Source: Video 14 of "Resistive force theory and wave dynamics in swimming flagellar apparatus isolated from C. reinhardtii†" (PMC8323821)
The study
The authors isolate flagellar apparatus (two flagella joined at their basal ends) from a wall-less strain of the green alga Chlamydomonas reinhardtii (SAG 83.81), reactivate them with ATP, film them at high speed and analyse flagellar waveforms, phase and swimming.

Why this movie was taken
It is the whole-cell reference for the isolated apparatus. It shows an intact wall-less cell attached to the substrate by its cell body, leaving its two flagella free. Imaging appears to be phase contrast, without fluorescent markers. Both panels show the same recording. The red line is overlaid on one flagellum and appears to be its computer-tracked shape; a green circle marks the line's outer end. The left panel also carries a green trace, apparently the accumulated path of that end; the right does not. The other flagellum has no overlay. The printed clock runs from 0 to 329 ms, about 1 ms per frame. Scale bar 2 µm.

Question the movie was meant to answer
What are the waveform, beat frequency and mean curvature of a flagellum on an intact cell, for comparison with isolated apparatus?

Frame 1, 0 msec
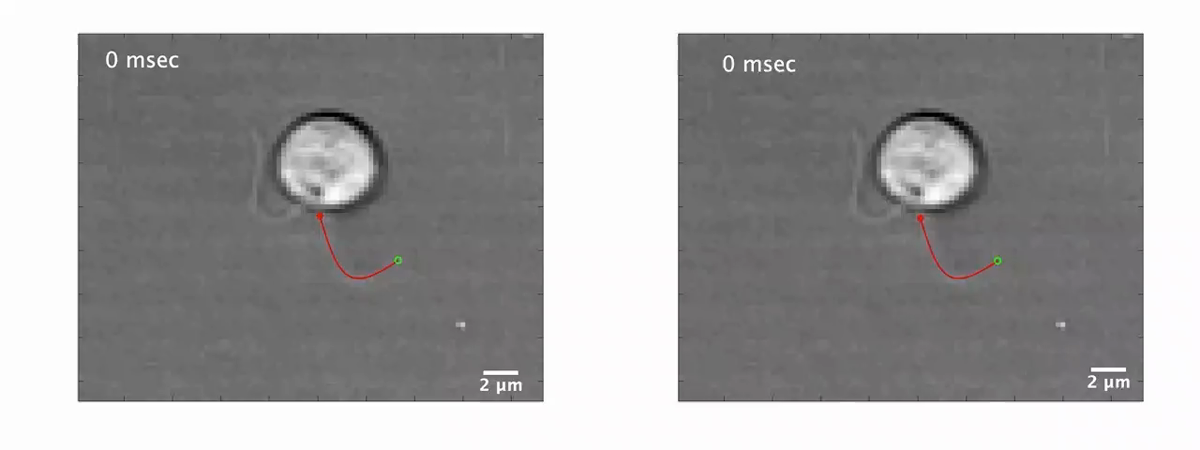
A wall-less *Chlamydomonas* cell is held by its body, so its two flagella, which would normally pull it forward in a breaststroke, work against the fluid without carrying it away. Each flagellum is a 9+2 axoneme whose ATP-driven dyneins slide neighbouring doublet microtubules. Basal anchoring and interdoublet links convert that sliding into bends that travel from base to tip. In free-swimming cells, an extended flagellum sweeps backward in the power stroke, then folds and is drawn forward close to the body in recovery. That asymmetry, seen as a nonzero mean curvature, gives net thrust at a scale where inertia is negligible. Here the cell supplies its own ATP and regulation, so the tracked shape gives the intact waveform, frequency and curvature to compare with reactivated apparatus.

Both flagella arise close together at one pole of the rounded body, marking its anterior. The tracked flagellum runs about 7 µm; its proximal part points forward and a single bend past midlength turns the tip outward, probably late recovery. The untracked flagellum bends nearer its base and lies back along the cell's flank, so it is probably earlier in recovery or just ending its power stroke. One frame cannot establish the direction of motion or whether the pair is synchronised.

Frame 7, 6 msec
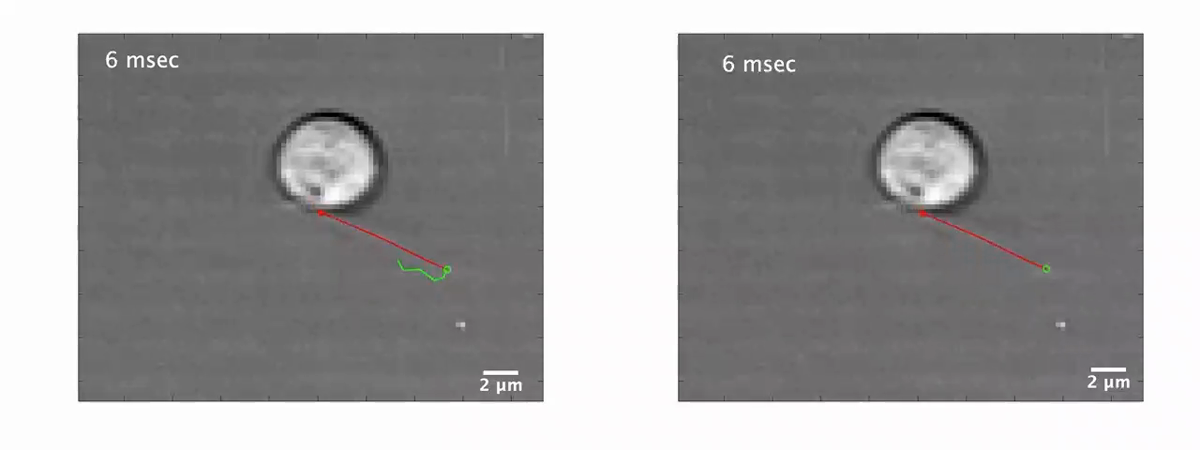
The tracked flagellum finishes recovery and enters its power stroke, supporting the earlier guess about its phase. Over 6 ms its bend shifts tipward and flattens until the tracked shape is almost straight, about 7-8 µm long. Meanwhile the proximal part swings roughly 45° from pointing forward toward the cell's flank. The tip first travels outward as the flagellum unfolds, then turns rearward in the last 2 ms, when the nearly straight flagellum pivots from its base. Probably the dyneins driving the recovery bend give way to the opposing set, first near the base, so that the old bend runs off the tip. An extended flagellum moving broadside meets more viscous drag than a folded one, which makes this stroke propulsive.

The untracked flagellum completes its own recovery in the same interval. Its hook moves outward and opens by about 4 ms, and by 6 ms its basal part points sideways, so it too is starting a power stroke. It went from an early recovery hook to extension in 6 ms, while its partner began from a later recovery stage, so it is probably moving through its cycle faster. Its distal part turns faint here, through either rapid broadside motion or tilt out of focus.

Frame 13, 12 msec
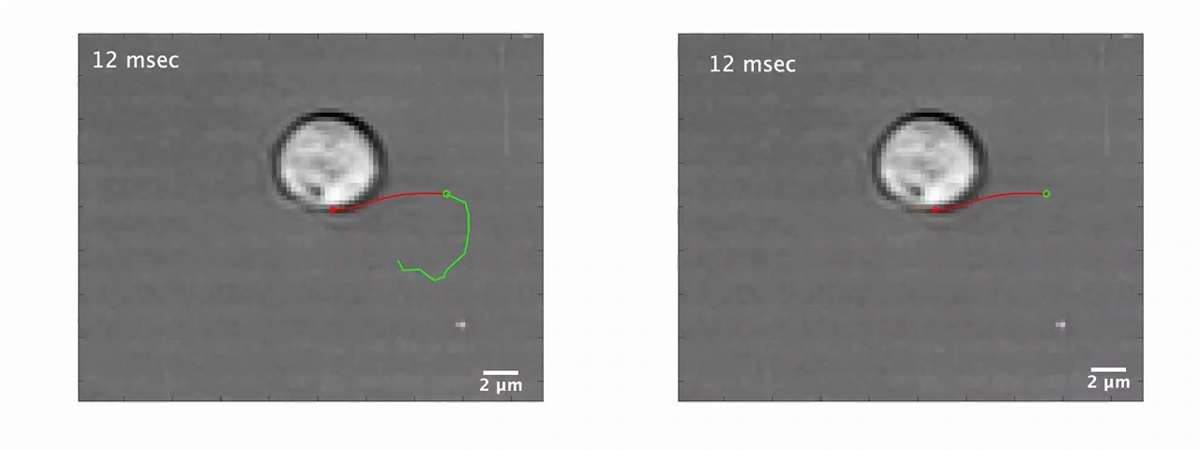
The tracked flagellum carries most of its power stroke here, sweeping rearward as an extended oar at a nearly steady rate. Its base-to-tip line turns about 30°, from pointing partly forward to slightly behind sideways, while the tip moves rearward at roughly 0.7 µm per ms. The shaft stays nearly straight until about 10 ms, so dynein-driven bending is probably concentrated close to the base, with the rest swung along against drag.

By 12 ms the flagellum is a shallow S. Its proximal part curves rearward along the flank, while its distal part bends the opposite way, and in the last millisecond the tip turns inward. The proximal curve has the same sense as the earlier recovery bend, so it may be the next one starting; the distal lag could be viscous drag or a travelling reverse bend. Some inward motion may be tracking error, as the traced length shortens by about 1 µm.

The untracked flagellum makes its power stroke at the same time: it extends sideways at about 7-8 ms and its proximal part lies back along the opposite flank by 11-12 ms. The two strokes overlap as in a breaststroke, although the untracked flagellum finishes a little earlier. The tracked tip has not returned to its starting position, so this beat exceeds 12 ms.

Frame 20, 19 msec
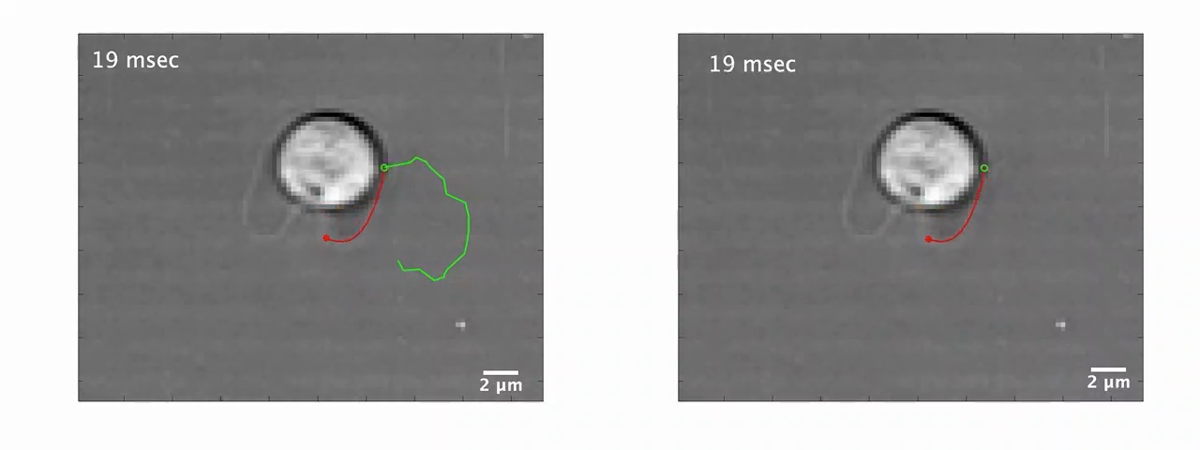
The tracked flagellum ends its power stroke and enters recovery, as dyneins near the base build a bend that folds it alongside the body. The proximal curve suspected at 12 ms is confirmed as this new bend: it sharpens into a hook and moves about 1.5 µm forward of the cell, while the opposite distal curve flattens, probably as the old bend runs off the tip. The tip reaches its rearmost point around 16 ms, then turns inward, nearly pausing before reaching the cell edge by 19 ms. That last jump may be exaggerated, because the trace shortens as it meets the cell's halo.

The trace's inner end also shifts forward, so it is not a fixed basal point, and my earlier base-to-tip angles are approximate.

The untracked flagellum is in recovery along the opposite flank and runs slightly ahead. Its basal hook is already formed at 15-16 ms, repeating its shape at the start, and has moved forward into a wide loop by 18-19 ms, when its partner's hook is only sharpening. Its cycle therefore lasts about 16 ms (near 60 Hz). The tracked flagellum's cycle is still incomplete, so that beat is slower than about 53 Hz: the near-mirror pose comes from two unequal rhythms passing close to alignment.

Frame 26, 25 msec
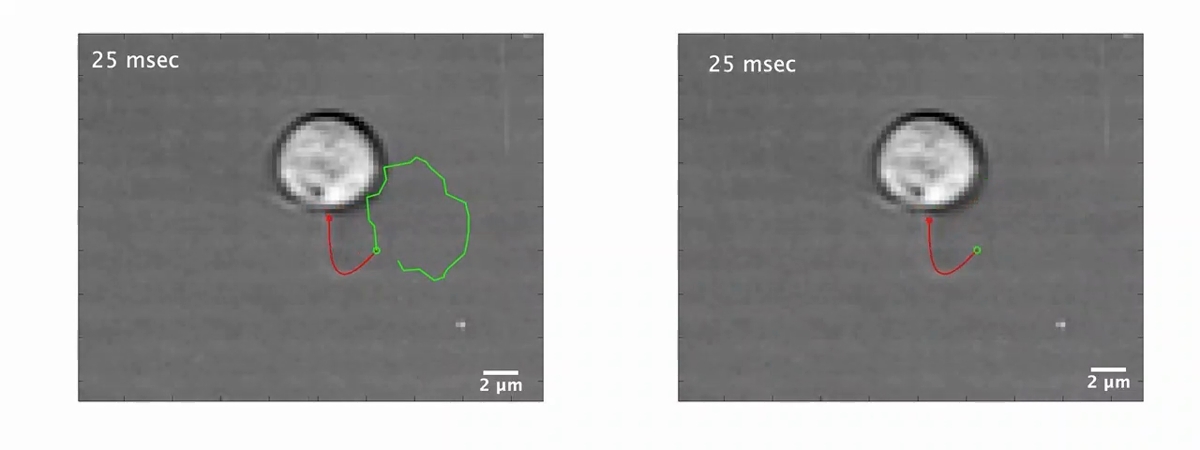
The tracked flagellum carries its recovery bend toward the tip, drawing its distal half forward beside the cell with little broadside sweep. The hook that sat near the inner end of the trace passes through a U and by 25 ms has its apex about halfway along, leaving the proximal part pointing forward, as at the start. The tip moves forward about 5 µm in uneven steps, first along the cell edge and then clear of it. Dynein activity is probably switching progressively along the axoneme. Moving the distal shaft largely along its own length should lower drag and so limit backward thrust.

The tip is now about 1.5 µm from its starting point, with the bend still short of its initial position, so the beat is nearly complete: slightly over 25 ms, or just under 40 Hz. The trace's inner end returns to the cell edge, so part of the base was probably missed at 19 ms.

The untracked flagellum has already finished recovery and begun another power stroke. Its loop opens at 20-22 ms, and it extends sideways and starts rearward by 24-25 ms, while its partner is still folded. The overlap of the first power strokes is therefore lost within one beat, as expected for a cycle near 16 ms beside one near 25 ms.

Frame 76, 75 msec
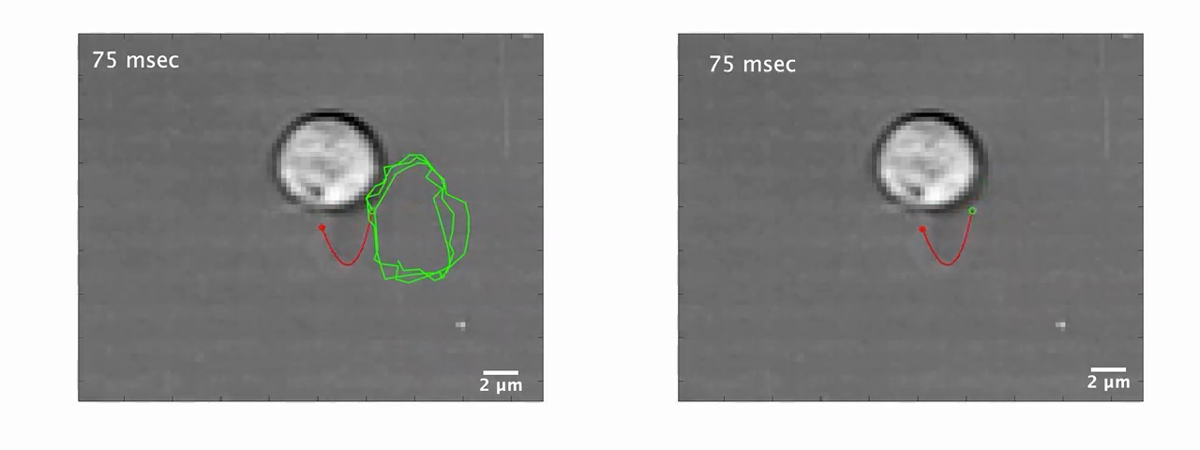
The tracked flagellum has completed about two more cycles with the same power stroke and folded recovery, so the cell is sustaining a stable asymmetric waveform. Its late-recovery shape at 50 ms nearly repeats that at 25 ms, giving a period of about 25 ms (40 Hz). At 75 ms the tip is about 2 µm short of that position, implying a cycle lengthened by perhaps 2 ms, or roughly 37 Hz. The tip loops nearly superimpose; the narrower later sweep may partly reflect shortened tracing.

The untracked flagellum completes about three cycles in the same time. Its forward loop opens near 34, 52 and 69 ms, so its period is about 17 ms (58 Hz). Each opening falls at an earlier stage of the tracked beat: just before mid-power stroke, then late in recovery, then early in recovery. This is continuous phase slip. In other work the two flagella lock to a common frequency when coupled, but alone the trans flagellum beats faster than the cis, for example 81 against 57 Hz in one cell (PMC3973360). The untracked flagellum may therefore be the trans one, but no eyespot is identified here.

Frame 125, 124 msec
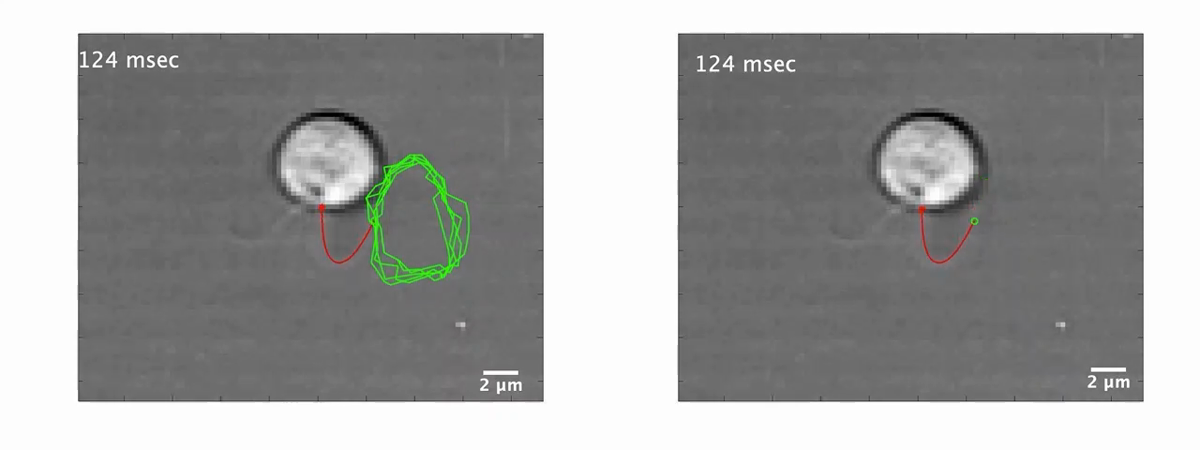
The cell keeps its tracked flagellum in a stable asymmetric beat. The flagellum extends and sweeps rearward from about 102 to 115 ms, then forms a proximal bend that moves tipward as it folds back. Its late-recovery shape at 99 ms nearly recurs at 124 ms, a period close to 25 ms. The 75 ms shape recurs near 123 ms, averaging about 24 ms, so the beat is roughly 40-42 Hz. The 37 Hz cycle before 75 ms was not sustained, so it was probably beat-to-beat variation or tracing error.

The untracked flagellum cycles faster: its loop opens near 87, 104 and 121 ms, a period of about 17 ms (59 Hz). Its hook at 102 ms coincides with the tracked flagellum's unfolding, and the next hook at 118-119 ms with its early recovery. This strengthens the case for phase slip, so two axonemes sharing one cytoplasm are keeping different rhythms. Three untracked cycles last nearly as long as two tracked ones, so similar pairs of poses return about every 50 ms. Probably their intrinsic difference exceeds what basal coupling can lock one-to-one, although attachment may contribute.

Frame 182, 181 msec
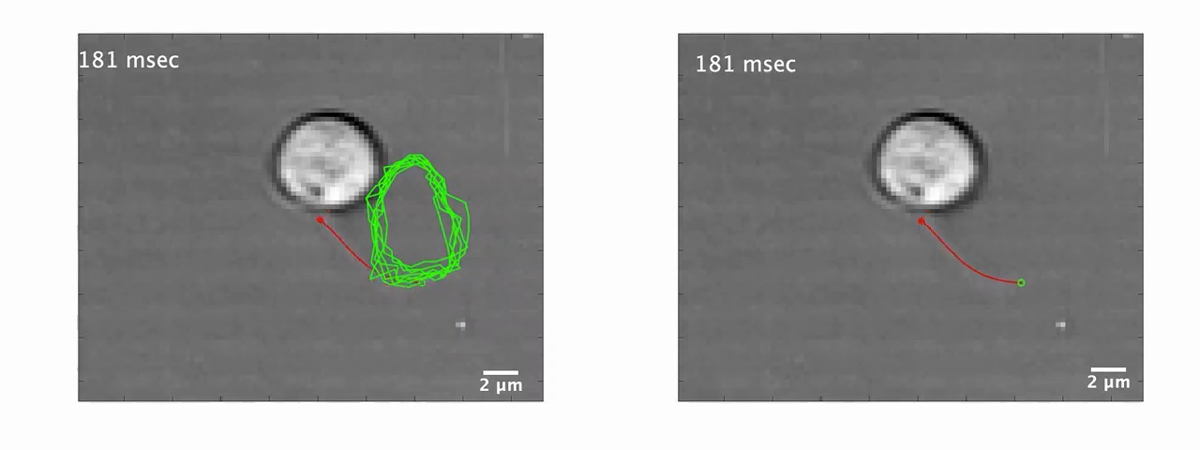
The cell sustains a regular, asymmetric beat in its tracked flagellum, while the other flagellum keeps its own faster rhythm. The tracked flagellum's folded late-recovery shape at 124 ms recurs at about 175 ms, two cycles later. Its unfolding shape at 156 ms likewise recurs at 181 ms, so the period holds near 25 ms (about 40 Hz). New tip loops stay largely within the earlier band, with no sign that the axoneme's drive is running down. Within a beat, the strong bend of recovery, which turns the flagellum through about 140°, outweighs the shallow reverse bend of 10-30° at 162-165 ms, in line with a nonzero mean curvature, though the tracing again misses some of the base.

The clearest evidence yet for phase slip comes from comparing 156 and 181 ms: the tracked flagellum is at nearly the same phase, yet the untracked one is opening in late recovery at 156 ms and is late in its power stroke at 181 ms, with its proximal part back along the flank. Its loop opens near 137, 154 and 171 ms, so its cycle is about 17 ms (59 Hz). Basal coupling, probably through the distal striated fibre, is therefore not locking the pair beat for beat.

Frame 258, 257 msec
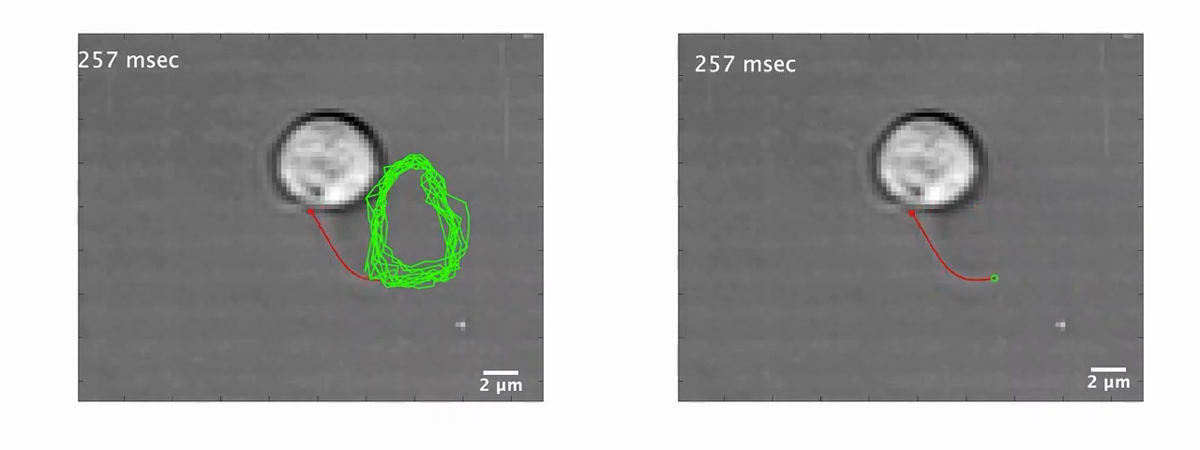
The cell keeps the same asymmetric beat in its tracked flagellum, with about three more cycles and no sign of fatigue or lasting change. The unfolding shape at 232 ms nearly recurs at 257 ms, and allowing for phase, the interval since 181 ms averages 25-26 ms per beat (39-40 Hz). The extended power stroke from about 235 to 248 ms and the folded recovery last similar times, and the tip returns at least as fast as it sweeps rearward. Where viscosity dominates, thrust would therefore come from the difference in shape rather than speed, which is why mean curvature matters here.

The untracked flagellum, ending a power stroke along its flank at 238 ms, forms a hook by 241 ms and opens by 244 ms. It extends sideways near 249 ms and reaches its 238 ms shape again only around 257-258 ms. That cycle lasts about 19 ms, and its loops since 189 ms average about 18 ms (55 Hz), slightly slower than the 16-17 ms of many earlier cycles. Meanwhile the tracked flagellum goes from early power stroke to late recovery, so the phases still slip.

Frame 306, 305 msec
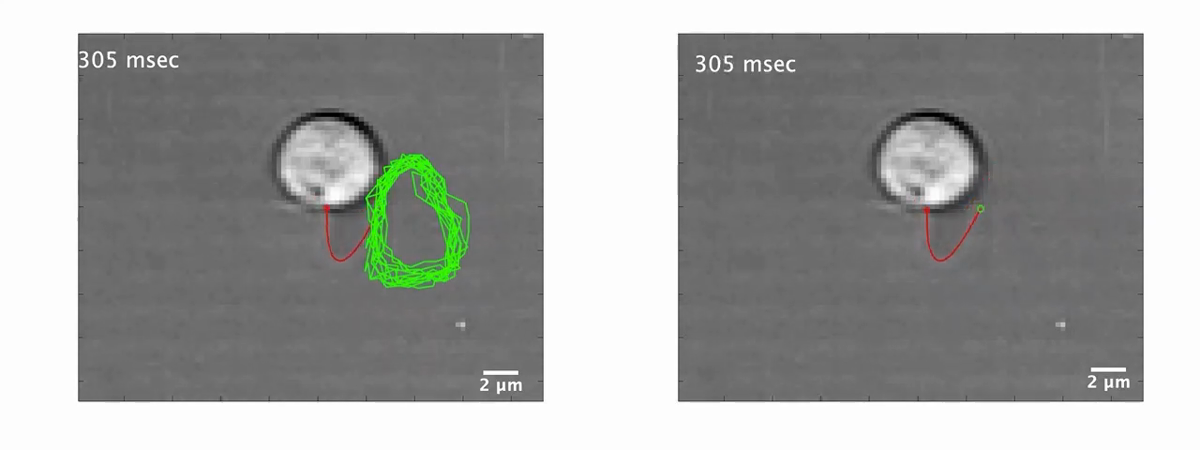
The cell keeps both flagella beating asymmetrically at unequal rates, with no sustained slowing of the tracked one. The tracked axoneme repeats its extended power stroke from about 286 to 296 ms, then builds a proximal bend that moves tipward as it folds. Mid-power stroke recurs after about 25-26 ms, near 266 and 292 ms (39 Hz). The folded shapes suggest a longer cycle, because at 305 ms the flagellum is still short of its 280 ms shape, but recovery is where the trace most often loses part of its length. The new tip loops keep largely to the earlier band, so this looks like beat-to-beat timing variation or tracing error rather than failing drive.

The untracked flagellum's loop opens near 262, 280 and 299 ms, so successive cycles last about 17 and 19 ms (58 and 52 Hz). Its rhythm is faster but more variable relative to its length. The hook meets the partner's late recovery first, near 279 ms, then its early recovery, near 298 ms, so phase slip continues. Shared cell physiology or weak coupling could vary the rhythm, but a millisecond or two is close to measurement uncertainty.

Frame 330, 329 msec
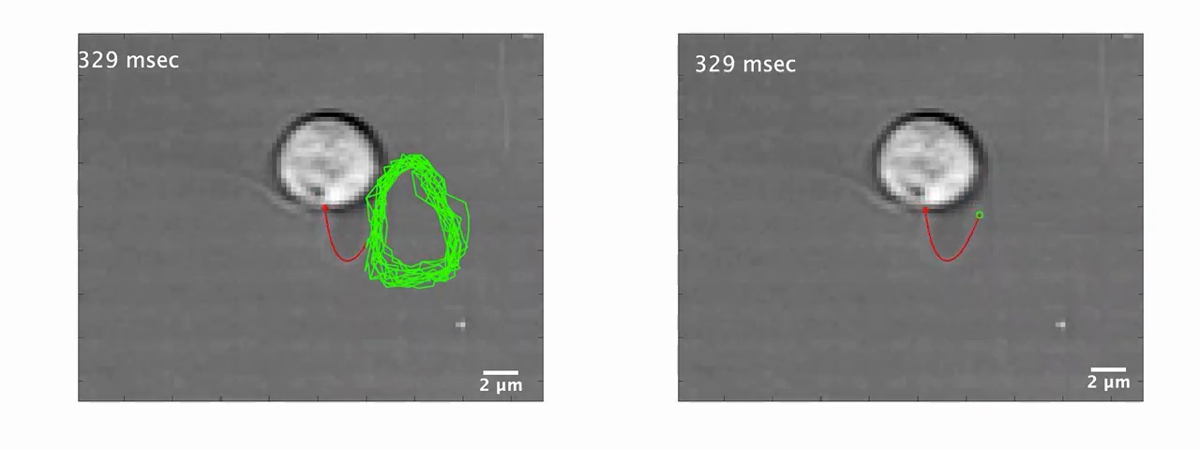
The cell drives its tracked flagellum through another full beat, and its partner provides the clearest out-of-phase view yet. The tracked axoneme unfolds by 309 ms, stays extended through its power stroke to about 317 ms, then builds a proximal bend that moves outward as recovery folds it into a U. At 329 ms it is very close to, and slightly past, its 305 ms shape, so this beat took just under 24 ms (about 42 Hz). The whole recording averages about 39 Hz with no sign of failing drive.

The untracked flagellum hooks at about 313-315 ms and its loop opens at 316-317 ms, 17-18 ms after the same stages in its last cycle. It extends sideways near 324 ms and is swinging rearward in its power stroke at 329 ms, while the tracked one is folded. Its beat is faster but a little irregular, perhaps because weak basal coupling shifts its timing without locking it.

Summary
The surface-held cell drives two 9+2 flagella in an asymmetric beat whose bends travel from base to tip. It supplies its own ATP; dynein switching between opposing sides of each axoneme is inferred. In the first beat, the tracked flagellum unfolded by about 6 ms and swept rearward nearly straight until about 12-14 ms. It then formed a proximal bend and folded forward beside the body, almost completing the cycle by 25 ms. Broadside extension followed by folded return would give net thrust where viscosity dominates.

The tracked flagellum makes 13 power strokes between about 7 and 320 ms. The 12 intervals average 25.6 ms (39 Hz), each lasting roughly 24-29 ms, with no progressive slowing. After a wider first sweep, the tip loops stay in one narrow band. The untracked flagellum completes 18 cycles between about 2 and 316 ms, averaging 17.5 ms (57 Hz, range 16-19 ms), and slows slightly from about 59 to 55 Hz. Their power strokes overlapped at 7-12 ms, but by 25 ms the untracked flagellum had begun its next one while its partner was still folded, and slip continued throughout. Three untracked cycles roughly match two tracked ones, without exact locking.

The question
The movie answers it for one flagellum of one cell. Waveform and frequency are clear: a nearly straight power stroke (6-12 ms), folded recovery (19-25 ms; similar fold at 75 and 329 ms), and 39 Hz. Mean curvature is not displayed, but the traced shapes allow an estimate: the recovery bend turns the flagellum by up to about 150° in one sense, the reverse bend by only about 10-30°, and averaging over whole beats gives roughly 0.2 rad/µm. That is near the 0.23-0.25 rad/µm reported for isolated wild-type axonemes (PMC4924999), suggesting that the static bend belongs largely to the axoneme. The tracing sometimes misses the base and varies in length (mostly 5-8 µm), so the value is approximate. The 57 Hz partner shows that one beat frequency does not describe this cell.

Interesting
1. The two flagella keep different rhythms, one about 1.5 times faster. Unequal intrinsic frequencies with weak basal coupling could cause this, perhaps aided by attachment. I am confident of the slip, less of its cause. Elsewhere, a cell's two flagella beat at 57 Hz (cis) and 81 Hz (trans) alone, but locked when together (PMC3973360), a ratio close to the one here. Track both flagella, identify cis and trans by the eyespot, and compare free and held cells and *vfl3*, which lacks normal striated fibres (PMC7267773).

2. The untracked flagellum remains detectable around its whole cycle, but its distal part turns faint whenever it extends and starts its power stroke. Fast broadside motion during an exposure could blur it, or it may tilt out of the focal plane, which would bias planar curvature. Confidence is moderate that either applies, low for which. Shorter exposures and high-speed multifocal or holographic imaging would separate them.

3. The first tracked tip sweep reaches slightly farther out than later ones, and both beat periods vary by a few milliseconds. Dynein switching may be noisy, or partner phase may shift the timing. Confidence is low for the sweep, because traced length changes and one later sweep nearly equals it, and moderate for the timing. Longer recordings with fixed-length tracing of both flagella, correlated with partner phase, would separate noise from coupling.

